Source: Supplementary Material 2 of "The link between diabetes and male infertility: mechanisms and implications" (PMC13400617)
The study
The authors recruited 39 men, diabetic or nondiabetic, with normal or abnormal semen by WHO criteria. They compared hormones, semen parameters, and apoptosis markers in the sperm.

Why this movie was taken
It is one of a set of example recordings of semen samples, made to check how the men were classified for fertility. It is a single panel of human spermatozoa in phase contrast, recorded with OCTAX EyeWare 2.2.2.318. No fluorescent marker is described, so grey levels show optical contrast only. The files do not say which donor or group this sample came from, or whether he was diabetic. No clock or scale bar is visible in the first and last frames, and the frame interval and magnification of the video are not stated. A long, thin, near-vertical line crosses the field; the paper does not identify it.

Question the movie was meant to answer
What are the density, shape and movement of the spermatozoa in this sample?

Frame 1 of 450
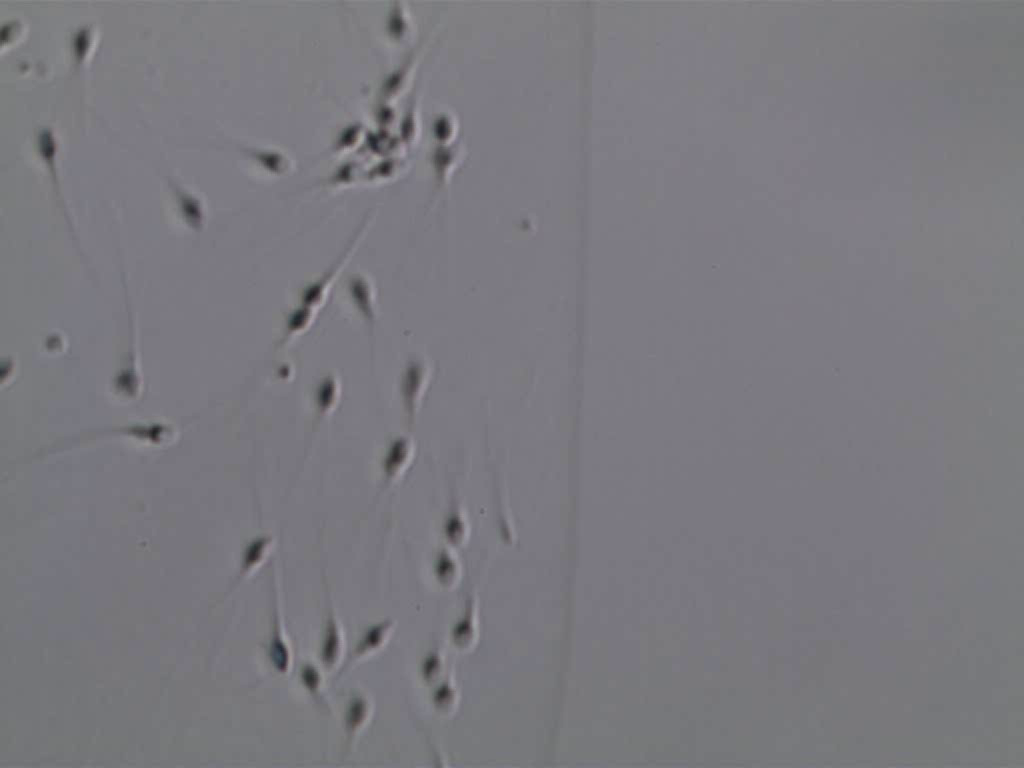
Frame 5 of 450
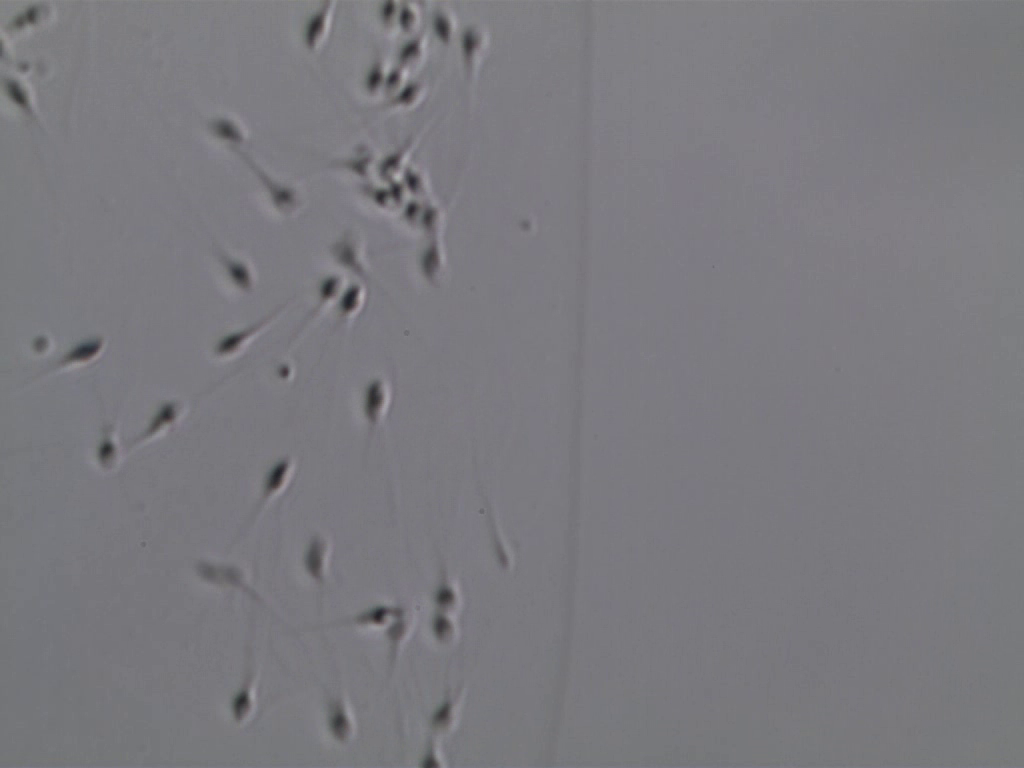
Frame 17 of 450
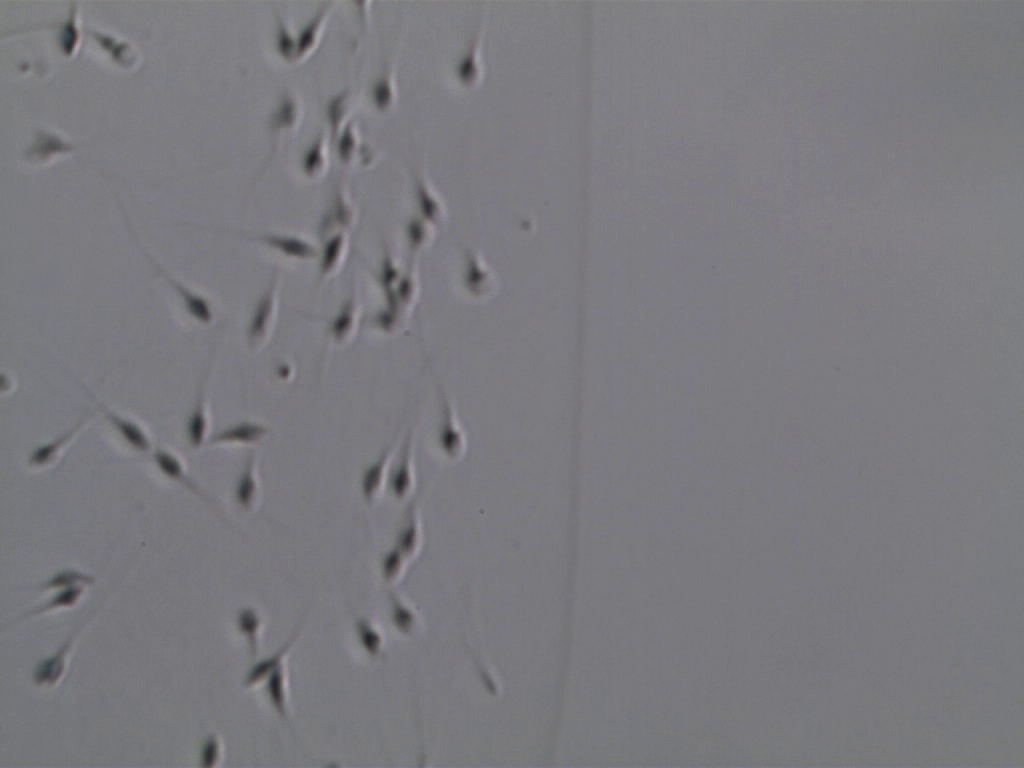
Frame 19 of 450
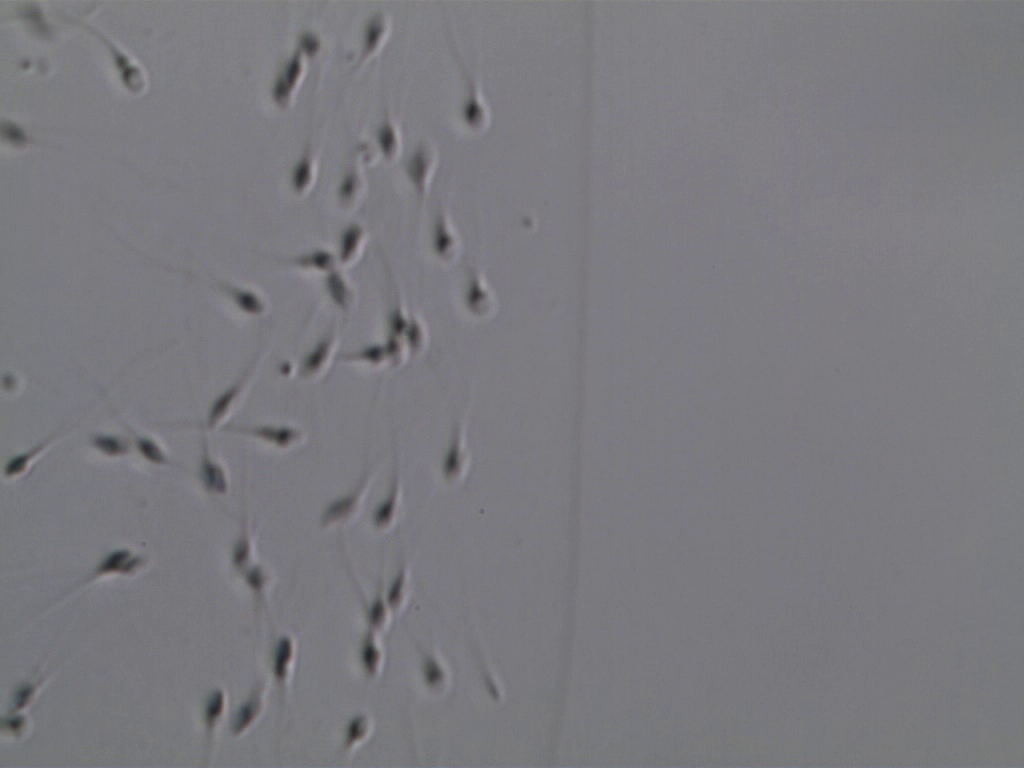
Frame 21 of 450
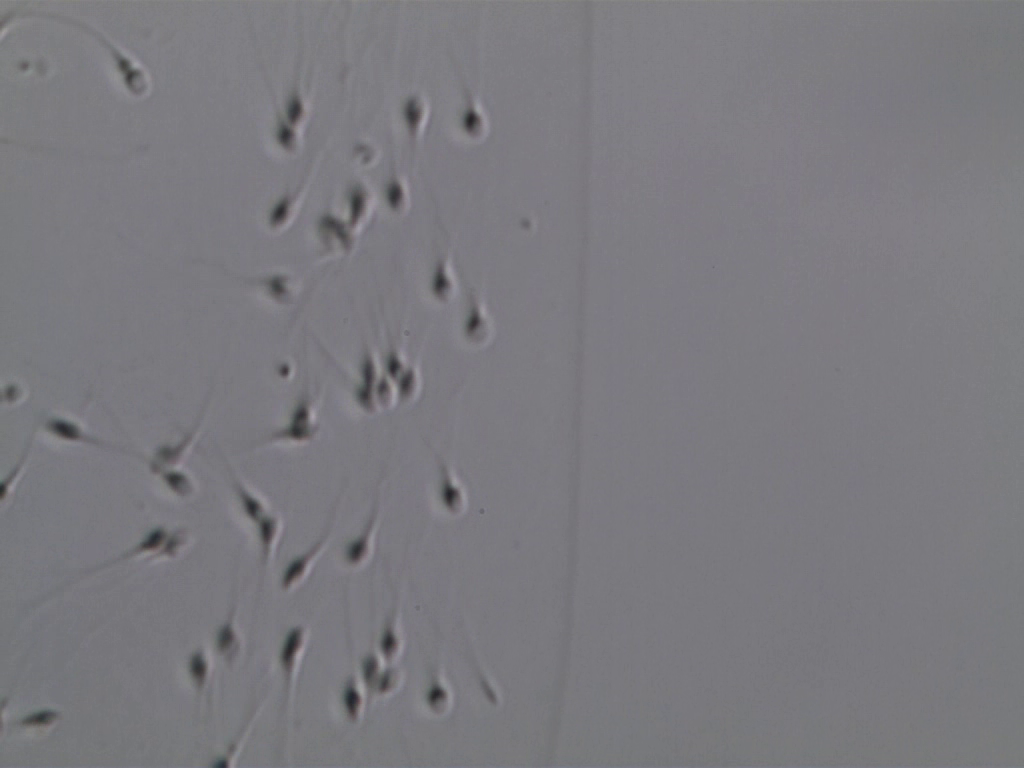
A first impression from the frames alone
The last field is a return visit to the first one, and neither the line nor the sperm limit has visibly moved. Seen: the round body, C-shaped fleck and outer speck keep the same mutual spacing and orientation in frames 17-21 and 401-450 on the contact sheets. The fleck-speck pair also shows this spacing in frames 26 and 39. The line lies about the same distance from the round body in both visits, and the outermost sperm again stop several head lengths inside it. The earlier notes treated the last field as another stretch. Inference: this gives an unplanned before-and-after pair at one site. A fixed line relative to stuck debris argues against a drying front or moving fluid edge as the cause of the stop. The initial head cluster is gone while about thirty cells remain, so the population turned over at similar local density. The tiny-tipped tail that stalled near the line in frame 21 is not evident at that place on the second visit, so it may have come loose.

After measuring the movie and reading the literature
Same sperm-sample edge filmed twice; edge stayed put
The recording ends at the place where it began, and between the two visits the faint line at the edge of the sample did not move relative to stuck debris, while about a third fewer sperm were in view and the nearest ones still stopped at about the same distance from the line.

What could not be tested comes first. The movie gives no liquid depth, no time between frames and no description of how the sample was mounted. The cause of the sperm limit therefore remains inference, from one site visited twice.

The first reader proposed that the movie ends in the field where it began. It does: 5 of 5 stuck bodies shift between visits by one rigid translation, with under 0.6 px of spread, 4 of 4 background patches agree, and 0 of 8 other still spans match. Individual small bodies were ambiguous, so the set carries the identification.

The line moved with the debris, by 121.23 +/- 0.30 px against 121.33 px, and injected half-pixel shifts are recovered. The nearest full-sized head lay 103-116 px away in 12 usable first-visit frames and 106-121 px in 51 last-visit frames, with medians of about 108 and 114. The limit thus held to about 6 px, less tightly than the line, and one head that stayed in place contributes to it. Along the edge the nearest head was 92-123 px away in 37 of 37 sampled frames, none beyond the line. Most cells moved, with a median step of about 15 px per frame near the line in both visits.

Two details were wrong. Density was not similar: the shared window held 31.6 detected heads, then 21.4. The tiny-tipped tail was not stalled throughout; it moved about 160 px along the line before slowing near frame 18. It was not detected there later, but nothing shows how it left.

The argument about drying is only partly sound. A freely receding front is not supported over this interval, but a pinned liquid edge stays still while it dries. I favour a pinned drop or film edge with a rim too thin for heads. A solid edge is still possible. The second recording with a line gives weak support: 17 of 20 frames had the nearest cell at 95-168 px, one at 242 px and two had none. The closer approach of 1 thin object is suggestive only.

The passages searched in the paper do not mention the edge. Fig. 2A shows this movie's interior field, not its edge. Gathering and chain-running along boundaries is known for human sperm (PMC7299960). What remains is a repeated stand-off beside an unidentified line, of modest interest: counts taken beside such an edge may change between visits and may not represent the sample (inference).

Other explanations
1) Look-alike debris in another field: against it, 5 of 5 bodies, 4 of 4 background patches, and 0 of 8 control spans matching (<0.01).
2) Freely receding drying front: no movement above about 0.3 px in the interval (0.03). The frame interval is unknown, so no limit on speed follows.
3) Pinned drying edge: NOT excluded. A pinned edge stays still while liquid is lost, so the first reader's argument does not remove drying. It falls within the 0.65 for a pinned liquid edge.
4) Solid edge (coverslip, chamber wall, scratch): also fixed, and sperm also follow walls (0.3). For: the immobility. Against: a wall at the line does not by itself explain a gap of about 110 px.
5) Passive flow carrying the cells: not directly tested, as no free passive particle was tracked. At this site most edge links go down in both visits (75 v 25; 186 v 74), which flow could give. Elsewhere on the edge the majority goes up in 3 of 10 spans (frames 112-124, 127-141, 377-391), against one uniform flow. Links in dense clusters are imperfect and not independent.

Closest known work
Nearest: PMC7299960 (opened). Human sperm gather in microchannel corners and at high density form chains moving in one direction. Same: crowding and chains along a boundary. Different: solid channels, no stand-off from a faint line, no repeat visit.
PMC4876399 (opened): bull sperm concentrate in corners up to 200-fold over bulk. Different: species, solid walls.
PMC8187733 (opened): single sperm in oil-surrounded droplets switch behaviour with interface curvature. Same: liquid interface. Different: enclosed small droplets.
PMC4667638 (search summary only): sperm swimming within 1 micrometre of a surface.
What is left as new: only a similar stand-off of about 110 px measured twice at one site beside an unidentified line. It was not found in six searches of open papers, which is not proof of absence.

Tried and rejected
Whole-frame phase correlation for stage drift failed because moving cells dominate it. Per-frame tracking of specks in the last visit, with a template start slightly misplaced, gave unreliable positions; centroids of temporal medians replaced it. Similar density between visits, as first claimed, was rejected (31.6 v 21.4 heads). A tail stalled throughout the first visit was rejected (it moved about 160 px). A persistent direction of edge traffic was looked at and left as a lead: it agrees in both visits here but reverses in 3 of 10 spans. No micrometre values are given: the frame interval is unknown, and the Fig. 2A scale bar would make heads implausibly long (inference).

